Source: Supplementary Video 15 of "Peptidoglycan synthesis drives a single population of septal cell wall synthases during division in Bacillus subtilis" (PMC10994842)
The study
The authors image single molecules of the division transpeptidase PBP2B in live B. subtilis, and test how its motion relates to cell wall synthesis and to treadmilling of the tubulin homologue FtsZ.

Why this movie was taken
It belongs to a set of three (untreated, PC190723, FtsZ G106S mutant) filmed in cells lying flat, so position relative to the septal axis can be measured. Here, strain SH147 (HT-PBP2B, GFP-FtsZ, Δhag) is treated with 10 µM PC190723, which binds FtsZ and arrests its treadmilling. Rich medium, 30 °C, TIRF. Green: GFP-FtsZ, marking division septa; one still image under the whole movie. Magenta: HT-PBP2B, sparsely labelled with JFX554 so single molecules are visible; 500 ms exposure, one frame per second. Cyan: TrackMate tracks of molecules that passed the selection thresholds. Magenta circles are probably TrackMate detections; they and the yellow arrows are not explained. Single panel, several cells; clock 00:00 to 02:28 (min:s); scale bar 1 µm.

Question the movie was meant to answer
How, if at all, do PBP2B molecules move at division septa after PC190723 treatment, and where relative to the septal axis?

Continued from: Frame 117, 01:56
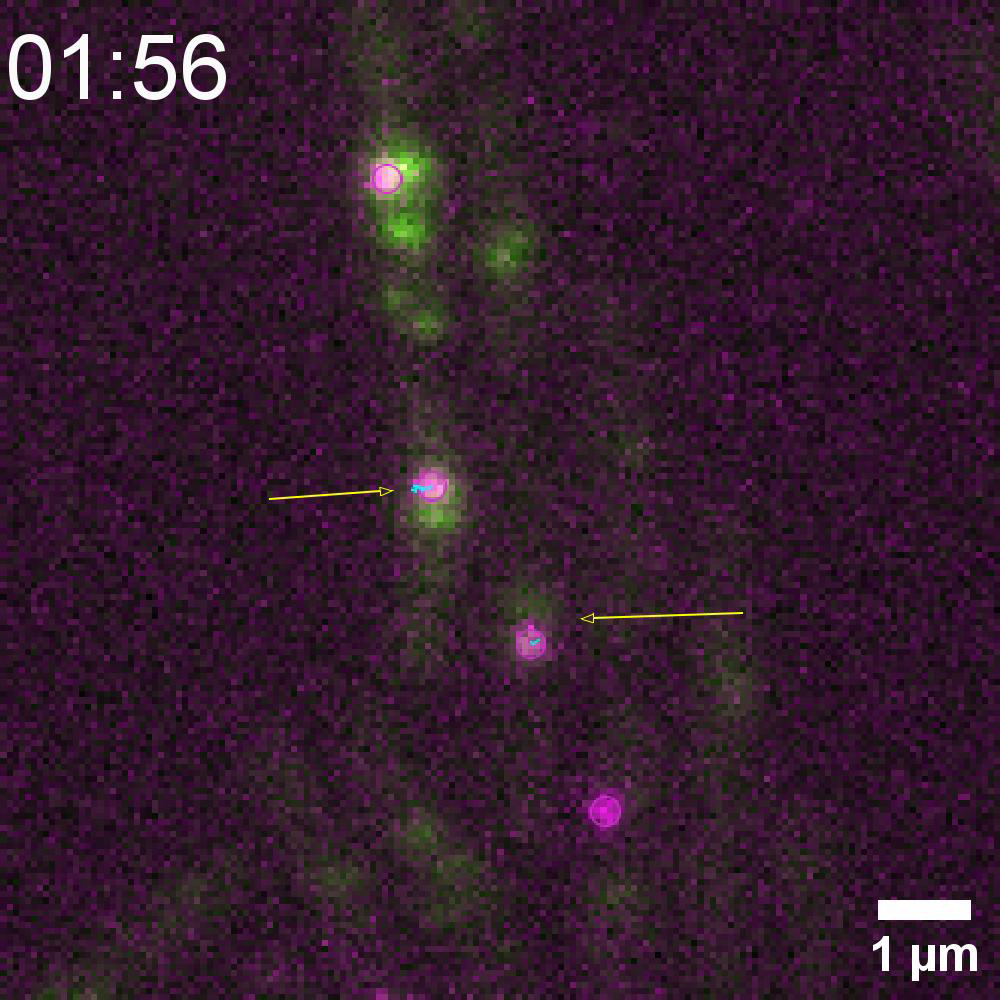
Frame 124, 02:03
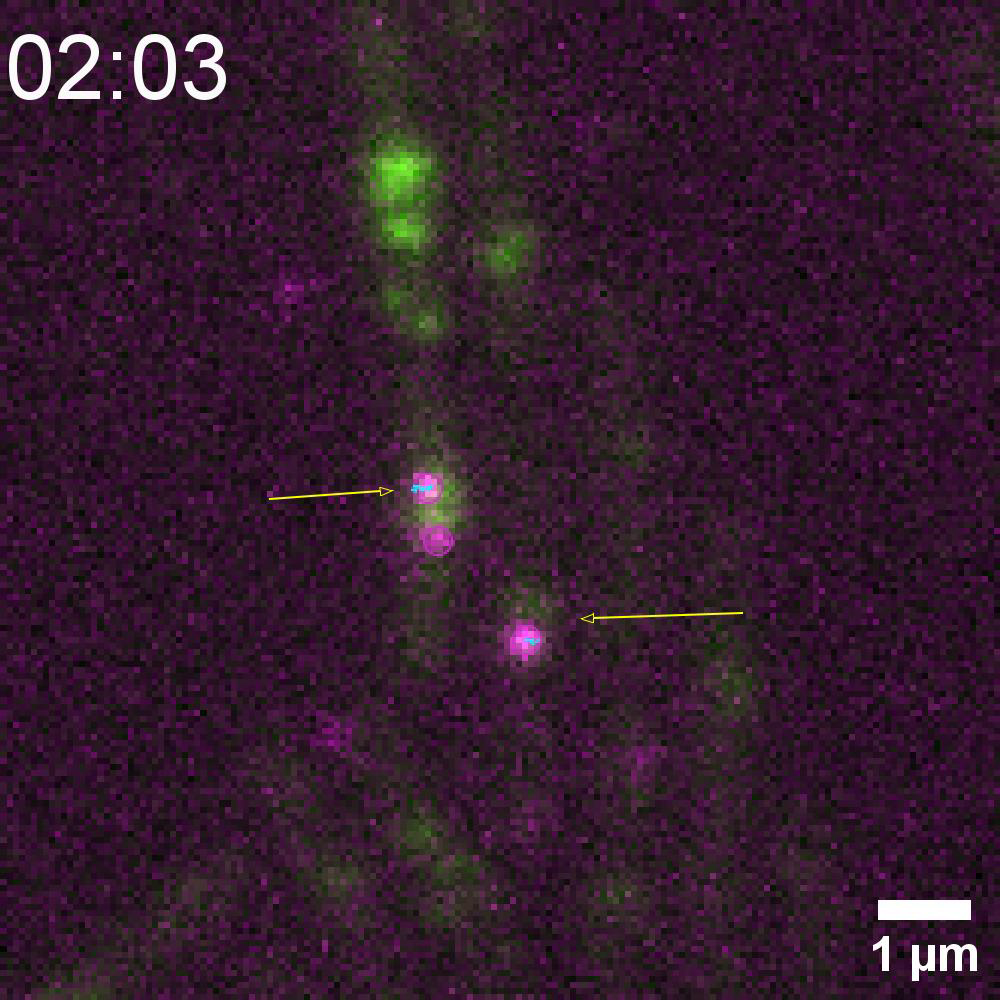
PBP2B at the two arrowed septa now behaves differently. At the right septum it keeps moving slowly in the direction it took before 01:56, covering another 0.08 µm or so across the cell by 02:03 with about 0.02 µm lengthwise change. The step is several times the localisation jitter and is spread over seven seconds, and it extends the earlier run to roughly 14 s, so slow synthesis-driven motion is better supported here. The pace is about 12 nm/s. Its brightening fits movement toward the coverslip-facing membrane, or a second labelled molecule.

At the left septum, PBP2B's inward run has stopped: it holds until about 02:01, then slips about 0.05 µm flankward, fitting a pause or a small backward movement. Another PBP2B is detected at 02:03 about 0.55 µm away lengthwise, at the band's far margin, probably by diffusion.

At the brightest FtsZ patch, PBP2B shifts obliquely by 01:58 and is gone by 02:00. In the cell away from the septa, PBP2B moves about 0.5 µm lengthwise between 01:58 and 02:01, then fades, as expected for an unengaged, diffusing molecule.

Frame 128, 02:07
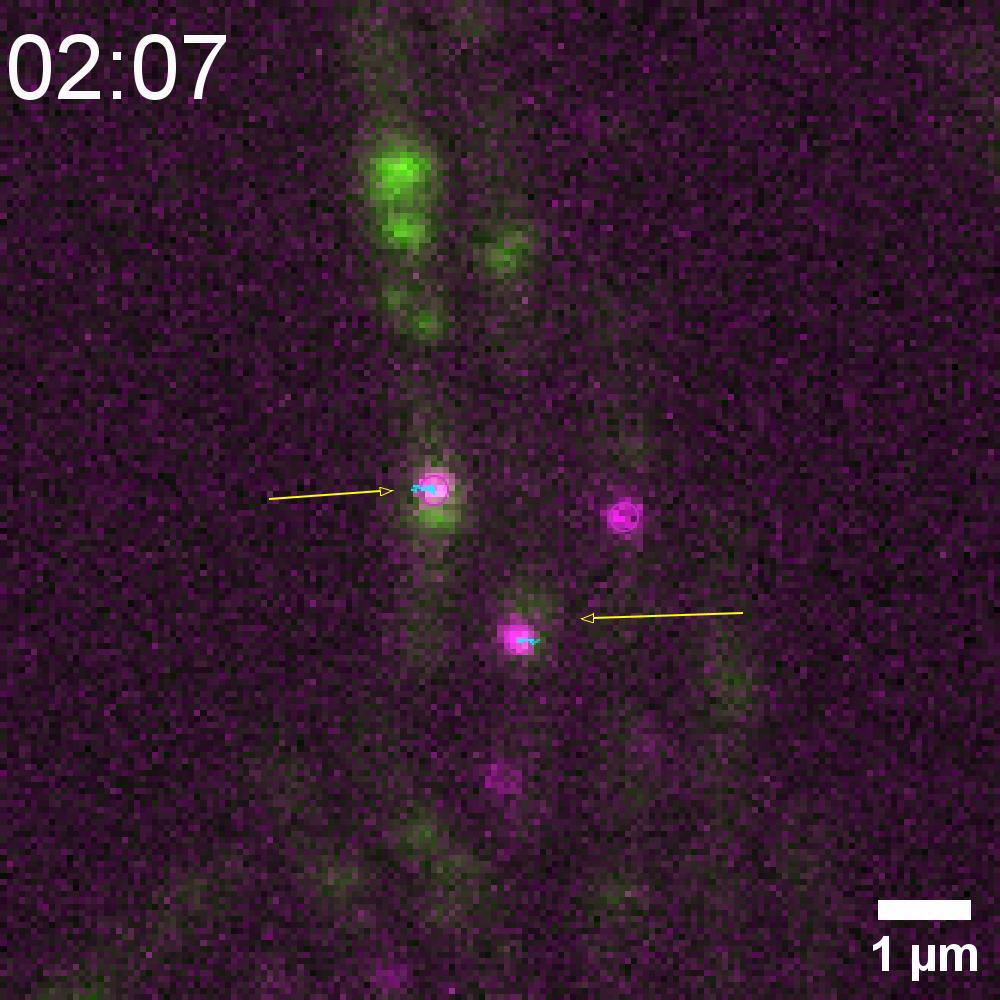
PBP2B moves slowly across both arrowed septa, in opposite directions, so stage drift cannot explain both runs. At the left septum it advances about 0.09 µm toward mid-width by small steps with little net lengthwise change, a little over 20 nm/s. The flankward slip before 02:03 therefore did not develop into a reversal. At the right septum it covers a similar distance at a similar pace in its established direction, now beyond mid-width, extending that run to about 18 s. With treadmilling presumably arrested, both runs fit synthesis-driven motion better than transport by FtsZ. FtsZ at the right septum forms two foci about 0.35 µm apart along the cell, and this PBP2B lies within 0.05 µm lengthwise of the lower one, so it is on FtsZ-marked division machinery, as far as a still FtsZ image can show. It stays bright past mid-width, so approach to the coverslip-facing membrane alone does not account for its brightening.

PBP2B at the left band's far margin is lost by 02:05. In the neighbouring cell, detections 0.2 µm apart in one second suggest diffusion, or two molecules.

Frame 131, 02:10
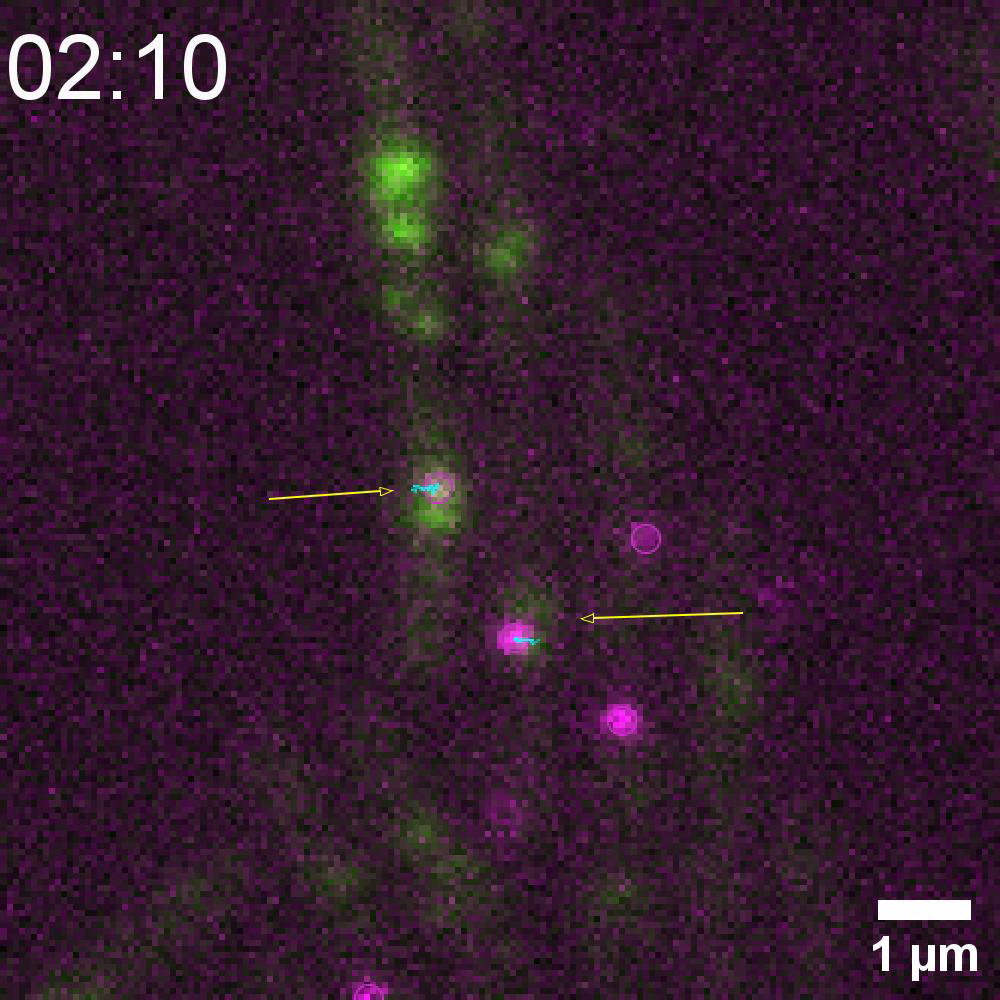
PBP2B stays engaged at both arrowed septa, with only slight further progress along the division plane. At the left septum it shifts about 0.05 µm in its established direction, now reaching mid-width. At the right septum it gains about 0.03 µm in its own direction, with a setback of similar size on the way. The left shift exceeds localisation jitter and continues the earlier run; the right one is close to jitter and may be a pause.

The left signal falls by about half within a second, between 02:08 and 02:09, without leaving its line. A molecule nearing mid-width should stay bright in TIRF, so this favours one of two dyes bleaching on molecules that were moving together or overlapping, or blinking, and weakens my earlier coverslip-approach explanation for its brightening.

PBP2B in the neighbouring cell behaves differently. The upper molecule zigzags by 0.15–0.3 µm per second and dims, while a second, about 2 µm away lengthwise, brightens by 02:08 and wanders 0.1–0.2 µm per second. Both look unengaged and diffusing.

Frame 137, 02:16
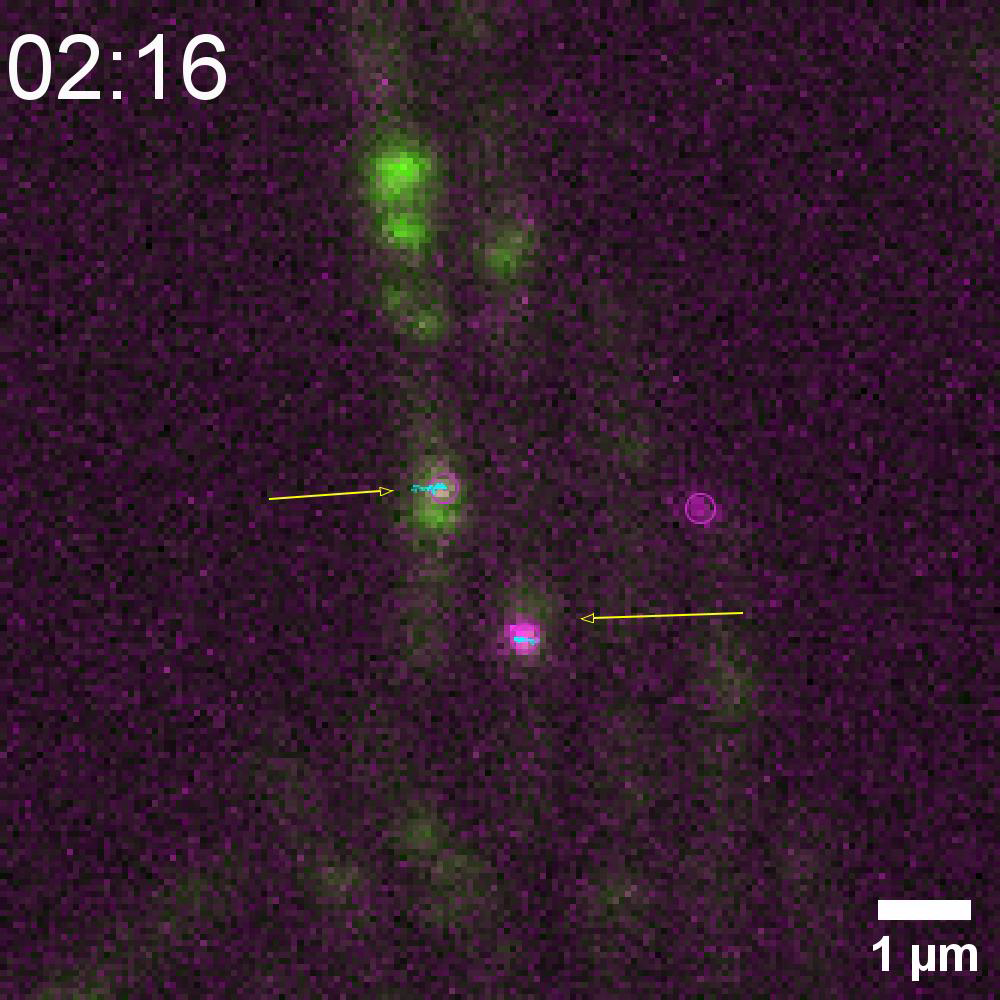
PBP2B at the right arrowed septum has reversed. Instead of continuing across the cell, it moves about 0.1 µm back along its earlier path by 02:16, with little lengthwise change. The return is gradual, at roughly 15–20 nm/s, a plausible synthase speed and similar to the outward run. Its brightness hardly changes through the turn, so loss of one of two overlapping dyes does not explain the shift; the same molecule or complex most likely turned round. A synthase could have disengaged and started another strand the other way, but loose tethering also fits.

PBP2B at the left septum, now dim, remains bound or paused near mid-width, shifting back and forth by about 0.05–0.1 µm without clear progress.

The bright PBP2B in the neighbouring cell wanders by no more than about 0.1 µm until 02:13 and then vanishes within a second, while a separate dim signal about 0.5 µm away is present at 02:14. Bleaching is likely, though fast diffusion remains possible. A newly detected molecule in the far-right cell is probably unengaged.

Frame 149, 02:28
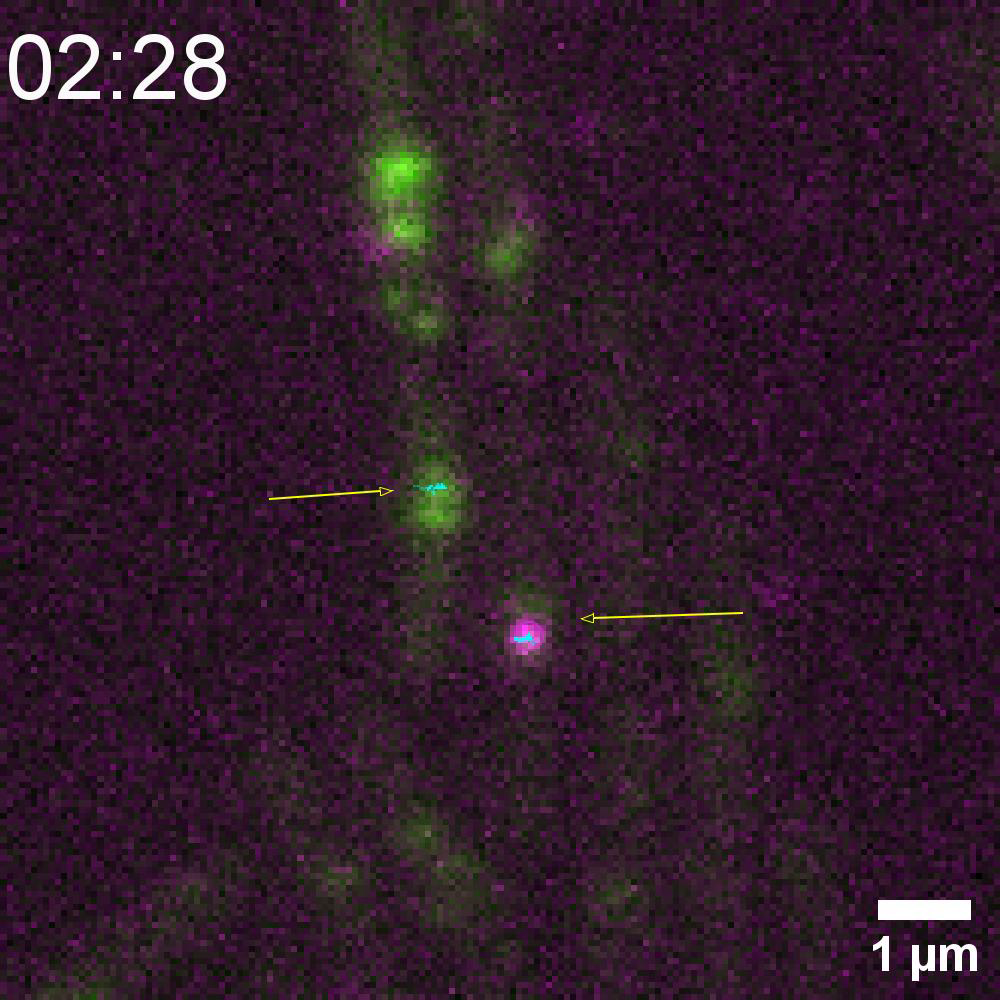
PBP2B at the right arrowed septum continues its return a little, then stops. It moves about another 0.06 µm back at the same slow pace until 02:20, so the whole reversal spans about 0.15 µm in roughly 10 s. It is then stationary for 8 s near mid-width and remains bright; it looks held or paused. At the left septum PBP2B is last detected at 02:19 and lost by 02:20. It had already dropped to about half brightness at 02:09, so this second step down fits bleaching or blinking of a second dye better than release. The trace still drawn there is only past motion.

At the brightest FtsZ patch, PBP2B is detected at 02:18 and 02:19, then reappears 0.25 µm away at 02:22 and shifts about 0.25–0.3 µm obliquely toward the flank by 02:25. It dims at 02:26, is bright again at 02:27 and dim at 02:28, so it probably blinks or moves there rather than leaving. In the far-right cell, recurring detections stay within about 0.3 µm until 02:25, so PBP2B there is probably confined or arrives repeatedly.

Overall, the movie shows slow, interrupted PBP2B movements across two septa. With FtsZ treadmilling presumably arrested, these fit synthesis-driven motion, though reversals and uncertain identities limit the evidence.

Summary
In *B. subtilis*, FtsZ filaments organise the division site at the membrane, while PBP2B crosslinks new septal peptidoglycan, working with FtsW. PC190723 arrests FtsZ treadmilling within seconds in this species (PMC8079713), so PBP2B motion that persists needs another driver. Early on, PBP2B mostly jitters, jumps or vanishes by tenths of a micrometre per second, as expected for unengaged, diffusing enzyme. At the left arrowed septum a molecule arrives at the band margin at 00:30, enters the band by 00:36, stays until 00:45 and then leaves by a fast lengthwise jump. PBP2B there is nearly immobile from 01:02 to 01:14. It then moves toward mid-width by 01:18, toward the flank (01:23–01:42, about 12 nm/s), back toward mid-width (01:42–01:54, about 19 nm/s), pauses, and runs on the same way (02:03–02:12, about 20 nm/s). It is lost at 02:20. At the right septum PBP2B crosses from about 01:49 to 02:08 (about 15–17 nm/s), returns about 0.15 µm by 02:20 and then stops. Engaged PBP2B therefore appears to alternate slow runs with pauses; synthesis is the likeliest driver, not a demonstrated one.

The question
Largely answered for these cells. PBP2B still moves at septa: slowly, intermittently and across the cell. Accepted tracks span roughly 0.4 µm (left) and 0.27 µm (right), with under about 0.05 µm net lengthwise change in each run, so motion follows the division plane. Scatter about the steady runs (about 15 nm) is close to that of a held molecule (about 10 nm), as expected for directed movement rather than confined diffusion. Each track overlies one FtsZ focus of a pair. The companion movies show similar slow runs along the septal axis, about 8 nm/s in an untreated cell and 9–12 nm/s with FtsZ G106S. Opposite runs around 02:07 exclude stage drift. The still FtsZ image cannot show arrest, molecule identity is insecure, and only two threshold-selected tracks appear. Blocked synthesis would test the driver; in *S. aureus*, septal synthase motion continues in PC190723 but is slowed or stopped when peptidoglycan synthesis is inhibited (PMC10994846).

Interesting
1. PBP2B reverses at both septa (about 01:42 left, 02:10–02:20 right) with little change in brightness, so exchange of overlapping molecules is not needed to explain it. A synthase may release one glycan strand and start another the opposite way. A PBP2B track in the G106S movie also appears to turn back, and FtsW in *S. aureus* changes direction too (PMC10994846). Confidence: moderate for reversal, low for cause. Longer-lived dyes and vertical cells showing the whole ring would test this.

2. FtsZ lies in paired foci along the cell axis, roughly 0.3–0.7 µm apart at several sites, and the tracked PBP2B stays on one. PC190723 is known to scatter FtsZ into many foci (PMC5045927), so the drug may split or misplace rings, or these could be assembly intermediates. The pairing is clear; its cause and PBP2B's preference for one focus are uncertain. Time-lapse FtsZ imaging before and after drug, with mapping of many tracks, would help.

3. PBP2B can dwell without advancing (01:02–01:14, 01:54–02:02, 02:20–02:28). It may be bound but inactive, awaiting precursor or activation. The left signal also disappears in two steps (02:09, 02:20), which suggests that two labelled PBP2B molecules were moving together. Confidence: moderate for stalling, low for cause and for pairing. Compare dwell times with altered lipid II supply, or in catalytically inactive PBP2B with a functional copy present.

